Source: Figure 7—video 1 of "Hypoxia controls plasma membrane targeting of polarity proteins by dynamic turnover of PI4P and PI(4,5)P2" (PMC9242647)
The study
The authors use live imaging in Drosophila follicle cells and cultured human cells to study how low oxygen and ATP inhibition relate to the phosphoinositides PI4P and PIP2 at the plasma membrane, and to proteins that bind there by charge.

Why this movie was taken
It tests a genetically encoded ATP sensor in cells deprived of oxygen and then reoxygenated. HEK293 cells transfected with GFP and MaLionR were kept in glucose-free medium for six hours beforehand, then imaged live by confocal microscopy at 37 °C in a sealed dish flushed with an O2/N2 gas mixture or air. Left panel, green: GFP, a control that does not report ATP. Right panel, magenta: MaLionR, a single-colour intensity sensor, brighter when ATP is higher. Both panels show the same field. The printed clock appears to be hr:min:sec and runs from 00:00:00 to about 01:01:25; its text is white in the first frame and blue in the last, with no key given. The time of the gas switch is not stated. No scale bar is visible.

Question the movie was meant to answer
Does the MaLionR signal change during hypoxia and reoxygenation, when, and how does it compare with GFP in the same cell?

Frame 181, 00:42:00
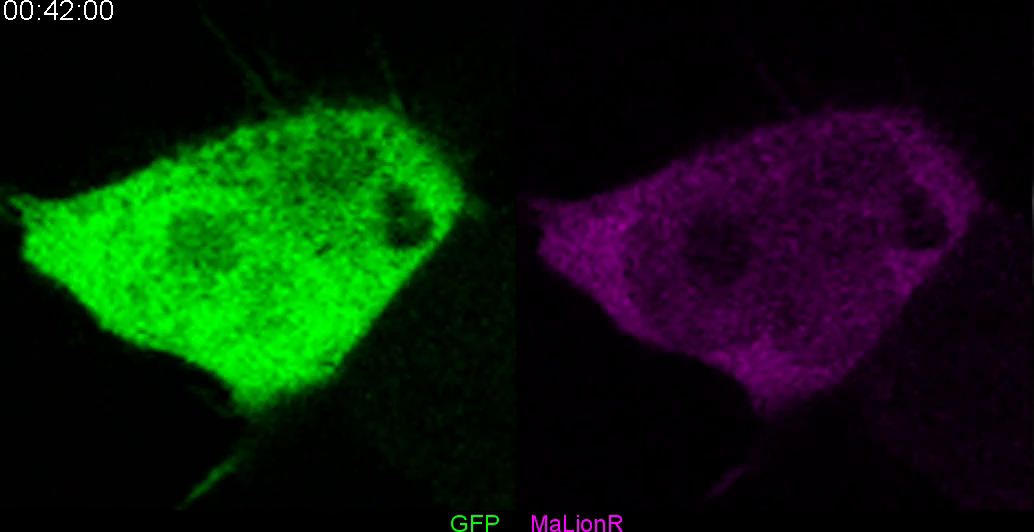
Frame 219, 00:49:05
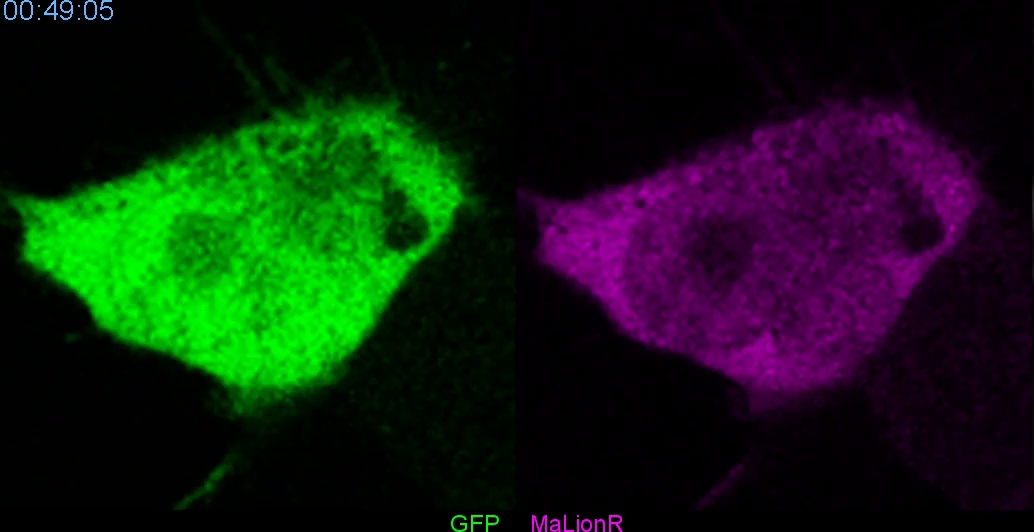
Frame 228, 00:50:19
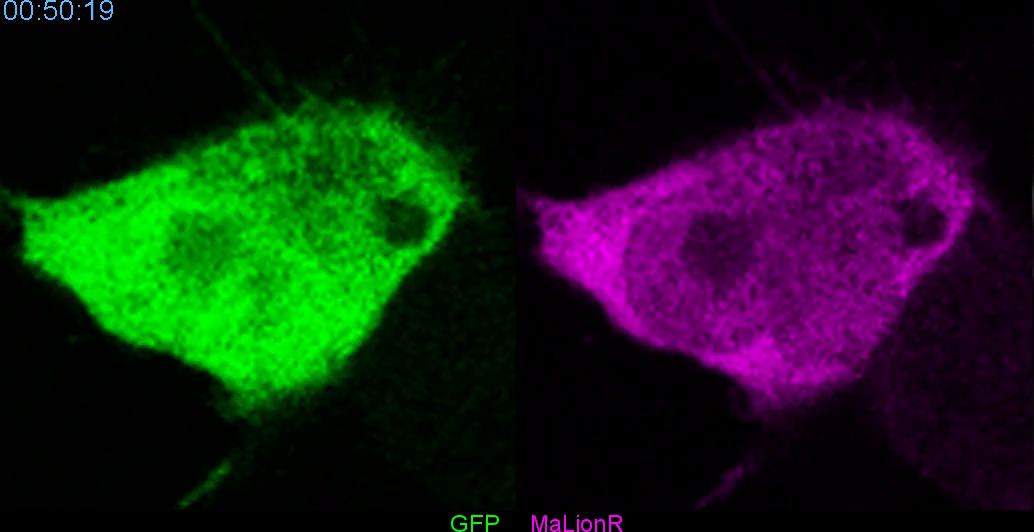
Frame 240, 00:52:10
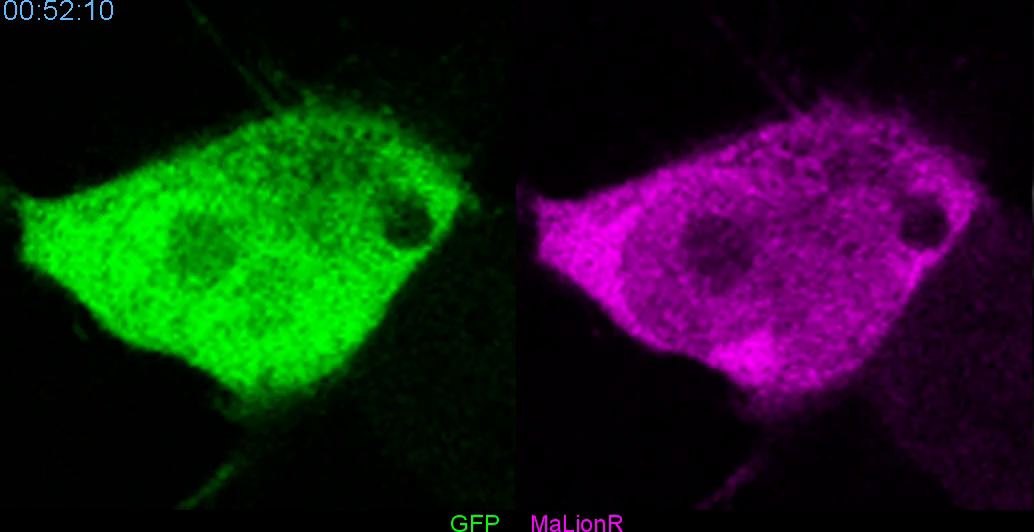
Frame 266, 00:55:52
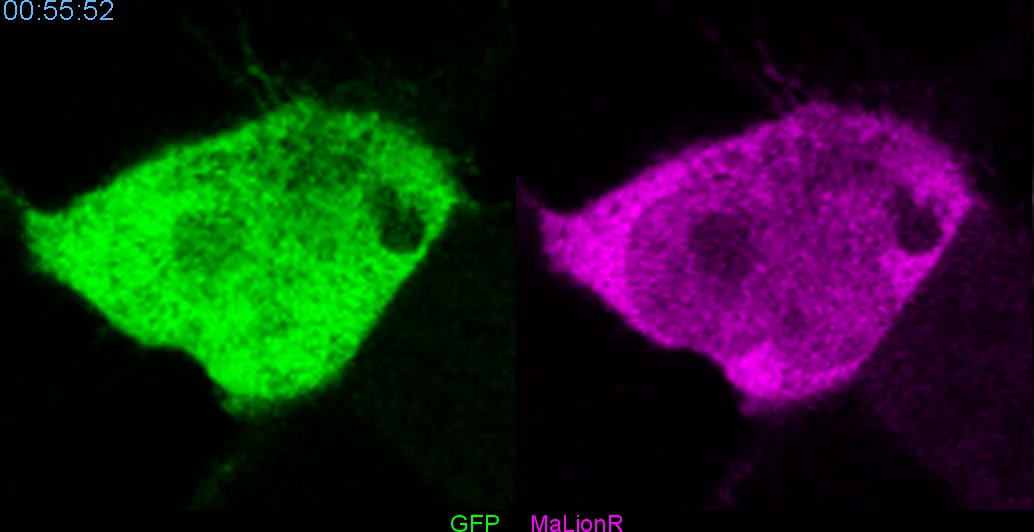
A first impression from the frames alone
The cell edge is nearly still at low ATP, then contracts and turns ragged only minutes after the ATP signal has recovered. Frames: the outline barely changes from about 00:37:00 to 00:48:00 while MaLionR is low. MaLionR climbs from 00:48:28 to about 00:53:00. Only afterwards (about 00:55:00 to 01:01:25) does the concave edge deepen, the pointed end narrow behind a ragged hook, and the section area shrink by about 5% (measured in the notes). Before the fall this edge was spreading, so the later state is not simply a return to the earlier one. Known: myosin II, actin turnover and plasma-membrane PIP2 synthesis all need ATP. Inference: mechanics lag behind ATP, perhaps because PIP2, ERM linkage or calcium handling recovers later, or because Rho/ROCK is overactivated on reoxygenation. Alternatives: contraction unrelated to ATP, phototoxicity from faster imaging, or focus drift. This is one cell.

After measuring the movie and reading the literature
One cell's edge freezes, then later retracts
In one human cell deprived of oxygen, the edge nearly stopped moving as ATP fell, moved again at about the time ATP returned, and pulled in its pointed end about four minutes later; slowing recurred in all four drug-treated cells measured, but restart and retraction were not consistently tied to ATP recovery.

A crawling cell spends ATP on growing actin at its edge and on myosin pulling behind it. Here one HEK293 cell can be outlined in plain GFP while MaLionR reports ATP.

What cannot be tested comes first. There is no oxygenated control at the same imaging rate, no z-stack and no marker for actin, myosin or calcium. Any cause is inferred.

The observation itself holds, in one cell. Among 72 distinct images, outline displacement was 0.7-1.7 px/min before ATP fell, 0.30-0.35 at low ATP, and 1.45 at 54-57 min. ATP half-recovered at 49.5 min. The left side held until 52.8 min, then retreated from 178 to 156 px, and section area fell about 5% from its peak. Drift and defocus do not readily explain this, though the nucleolus shrinks somewhat.

Two corrections matter. Movement restarts at about 47.5 min, with or before the visible ATP rise; only net retraction is late. And while the tip retreats, the bottom corner advances, reversing the earlier pattern. The stalk had also retracted before ATP fell. Ordinary migration on a new heading therefore remains a serious rival.

The companion movies block ATP with drugs. Slowing appears in 5 of 5 cells measured, counting this one, though the drug movies have only a short baseline. Restart follows ATP in just 2 of 4 sensor cells. One cell speeds up while MaLionR is flat, and another is faster before the ATP rise than after it. Ends retract 4-7 min after half-recovery in 3 of 3 followable cells, but two of those received new medium, and in one a second tip began retreating before ATP rose. In the paper's stills, 0 of 2 other hypoxic cells clearly retract, one being followed only briefly.

So low ATP slowing the edge is likely; retraction caused by recovery is closer to even odds or below. A PIP2 lag is disfavoured, since the authors find PIP2 returning together with MaLionR. Rho, ERM and calcium remain open.

The paper analyses sensor intensity and membrane localisation, not movement or shape, and its stills of this cell stop at 54:38. The principle is known: in endothelial cells, hypoxia and energy loss silence Rho/ROCK/myosin signalling and reoxygenation restores it. What is left is the timing in one hypoxic cell, not found in a short search: a modest new case. Many gas-only cells, with oxygenated controls at 37 s, would decide it.

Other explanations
1. Ordinary migration resuming on a new heading, about 35%. For: earlier the tip advanced and the stalk base retracted at comparable speeds; later the reverse (sector correlation -0.41); 0 of 2 other hypoxic cells in the stills clearly retract. Against: tails also retract after recovery in 2 drug-treated cells.
2. Washout medium drives contraction in videos 2-3: credible for both. Drugs were washed out with normal media. It cannot explain the main cell, which received only gas.
3. Phototoxicity from 37 s imaging, about 10%. For: interval shortened at 46:00; no control. Intervals in videos 2-3 were not measured as a test.
4. Focus or plane change as main cause, about 5-8%. Against: steady sharpness, local ragged hook. For: nucleolus shrinks; no z-stack.
5. Delayed PIP2/ERM linkage. Authors report PIP2 recovery concurrent with the MaLionR rise and PI4P earlier, against a long PIP2 lag; ERM untested.
6. Contact with an incoming cell, low: it enters the far upper right at about 57-58 min, after retraction began.

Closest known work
Nearest opened: PMC7303175 (passages). Endothelial cells; severe hypoxia with glucose loss lowers RhoA/ROCK/pMLC and prevents drug-induced contraction and blebbing; reoxygenation rapidly restores signalling, attributed to ATP and/or ROS-activated RhoA. Same logic; differs in cell type, added drug, and no single-cell ATP sensor. Left as new: only the minute-scale order of ATP signal, edge motion and retraction in one hypoxic HEK cell.
PMC7576174 (passages): ATP depletion prevents motor and polymerisation activity; cells soften; no recovery kinetics.
Not opened: PMC4683464 (blocking glycolysis cuts lamellipodia and migration), PMC2659440 (creatine kinase and motility), PMC12325465 (heart-cell hypercontracture when ATP returns with calcium high), abstracts only; Aslam 2013 J Physiol (hypoxia-reoxygenation, RhoA, Rac1, MLCK), title only; my search did not return it.

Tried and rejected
Counting 308 frames as independent (72 are). Frame-to-frame motion, because the interval changes at 46 min; fixed 3 min lag used. Drift and choice of threshold as causes: rejected. "Mechanics as a whole lag ATP": rejected, movement restarts at about 47.5 min. "Restart always follows ATP": rejected by 2 of 4 sensor cells. Video 4 area after 40 min: mask merges with neighbours. Video 3 bottom cell: seen to round, too dim to segment. Video 2-3 outlines rest on MaLionR with a scaled threshold, where dim noise would raise apparent motion. Fly movies not opened: no comparable free edge.

